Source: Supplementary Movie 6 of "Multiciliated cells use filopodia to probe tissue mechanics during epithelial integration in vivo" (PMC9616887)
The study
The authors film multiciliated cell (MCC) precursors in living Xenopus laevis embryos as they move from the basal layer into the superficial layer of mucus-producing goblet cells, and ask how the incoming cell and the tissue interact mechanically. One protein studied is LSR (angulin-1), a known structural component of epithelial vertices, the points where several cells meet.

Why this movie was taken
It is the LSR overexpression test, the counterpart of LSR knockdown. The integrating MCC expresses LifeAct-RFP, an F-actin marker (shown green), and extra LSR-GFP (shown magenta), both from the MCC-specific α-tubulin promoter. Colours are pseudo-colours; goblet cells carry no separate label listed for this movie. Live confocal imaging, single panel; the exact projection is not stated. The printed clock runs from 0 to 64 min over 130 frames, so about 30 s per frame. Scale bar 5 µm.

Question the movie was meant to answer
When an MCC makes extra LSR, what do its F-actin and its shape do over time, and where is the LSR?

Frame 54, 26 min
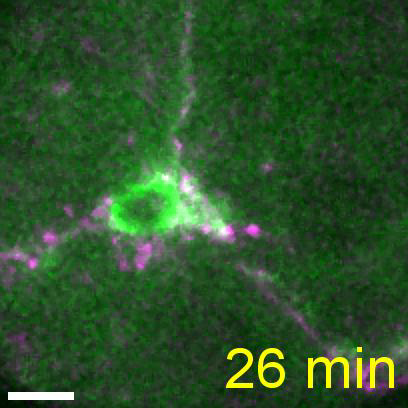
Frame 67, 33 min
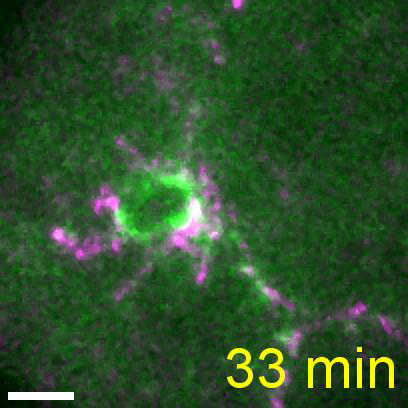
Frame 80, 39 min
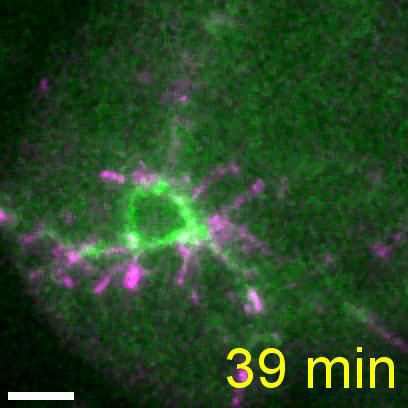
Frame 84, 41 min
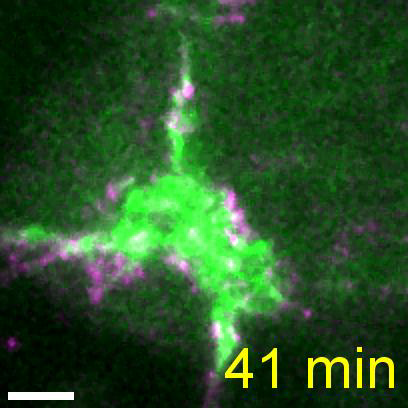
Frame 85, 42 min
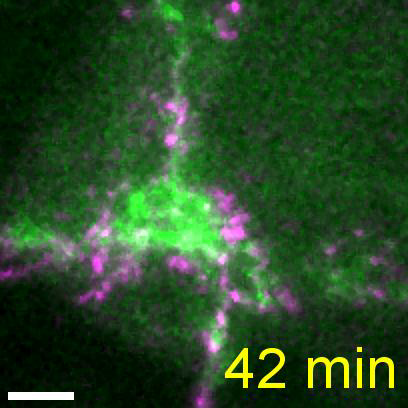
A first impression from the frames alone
A neighbouring branched site is drawn in, by less than half its starting distance at the end, with actin-LSR strands spanning the gap. Seen: the distance from ring centre to branched site falls from about 19 µm (26 min) to 15 (33), 12 (36) and 8 (44). A strand carrying both markers runs across the gap near 27 and 36 min. Shared drift cannot shorten a separation. Inference: the MCC may reel in a second goblet vertex by shortening the border between them before it opens its apical face. An earlier approach (8-10 min) partly reversed at 13 min, which would suit a ratchet that failed at first and later held.

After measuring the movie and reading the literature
Incoming ciliated cell draws a neighbouring junction close
In one young multiciliated cell making extra LSR, a nearby three-armed site, probably a corner between skin cells, came to about a third of its starting distance, which looks like the border collapse the source paper already reports for cells without extra LSR.

What is missing comes first. This movie has no goblet label, no cutting experiment and only one LSR-overexpressing cell. I did not re-click blind. The one test of reeling by visible strands came out against it.

Multiciliated cell (MCC) precursors enter the frog epidermis where goblet cells meet. The source paper's main claim is that the incoming cell pulls on nearby vertices, collapses the border between them and enters at the higher-fold vertex. The first reader saw a branched site approach the actin ring of an LSR-overexpressing MCC and proposed reeling.

The approach is there, for 1 site beside 1 cell. On the movie's bar, separation is 19.8 +/- 0.8 um between 13 and 25 min, 14.0 at 33, 12.1 at 36 and 6.7 at 42, and then stays at 5-7.5. An earlier approach, 20.3 to 15.5 um, reversed. Click noise is much smaller, and tilt alone would need about 70 degrees. The site has three arms, as a goblet vertex would, but is indistinct in frames 75-81.

The mechanism is partly supported at best. Strands span the gap during the approach (frames 68, 74) and when none is under way (9, 39, 48). Their occupancy is unrelated to approach speed; actin is weakly related before any correction. In the first approach another feature also came nearer, so that one may be partly tissue-wide. One reversal and one hold do not make a ratchet. A one-frame actin surge accompanies the last step, but most of the approach came before it.

Labelled borders behave alike in 2 of 2 movies measured by hand: Movie 11, about 8.9 to 3.7 um, and Movie 12, which shortens and then lengthens. Movie 9 agrees by eye. One border of the myosin-inhibited cell in Movie 15 keeps about 0.8 of its length. The paper plots such events and reports collapse in 147 of 168 integrations. Supp. Fig. 2h shows this very cell, for its ectopic filopodia only.

That figure suggests a scale error: matching one filopodium makes the movie frame about 14 um wide, not 31. The approach would then run from about 9 to 3 um, ordinary for this paper, so no claim of longer or faster collapse with extra LSR is kept.

Verdict: the observation is real, and most likely an unremarked example of the source paper's own finding (nearest work, PMC9616887). What is left as new is that one LSR-overexpressing cell appears to do it too. Calcium-linked actin surges are known in MCCs but reported dispensable for remodelling (PMC12274442).

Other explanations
1. MCC protrusion retracting along a still border, or the cell body rounding up (about 15%). For: no goblet label; Supp. Fig. 2h shows the body going from triangular to round. Against: the site's other two arms appear to move with it.
2. Identity swap in frames 75-81 (about 6%). For: no clear node. Against: 12 um before and 10 um after, on one trend.
3. Tilt or focus change as the whole cause (about 4%). For: the dark limb of the tissue moves across the field, and another feature also approached at 5-10 min. Against: threefold foreshortening needs about 70 degrees and the ring stays round.
4. Goblet cells contracting by themselves: a rival on cause, not on the border collapse, and not separable here. The paper's myosin timing argues against it as initiator.

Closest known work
PMC9616887 (opened; source, nearest): same border shortening toward an integrating MCC, with holds and reversals, with labelled goblet borders and no MCC LSR overexpression. Left as new: only that one LSR-overexpressing MCC appears to do it too, with an actin ring already visible.
PMC12274442 (opened, passages): calcium transients precede brief apical actin enrichment in Xenopus MCCs, like the frame 84 surge, but are reported dispensable for junction remodelling; its LSR content was not checked.
PMC6037471 (not opened, abstract opening only): vertex sliding in Drosophila, different tissue, no incoming cell.

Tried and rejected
Automatic ring centre: failed in several frames. Strand occupancy as predictor of approach: no relation. Unusually long and fast collapse (0.65 um/min against about 0.1-0.15 read from Fig. 5b and Supp. Fig. 6b): rejected, because the figure's scale bar would make it about 9 um and 0.3 um/min; this scale is itself an eye-match of one filopodium. Top vertex as internal control: mostly off field, identity uncertain; hand readings in Supp. Fig. 2h gave about 13, 16 and 12 um at 11, 38 and 47 min, so no claim. Ratchet: 1 reversal and 1 hold, not supported as such.

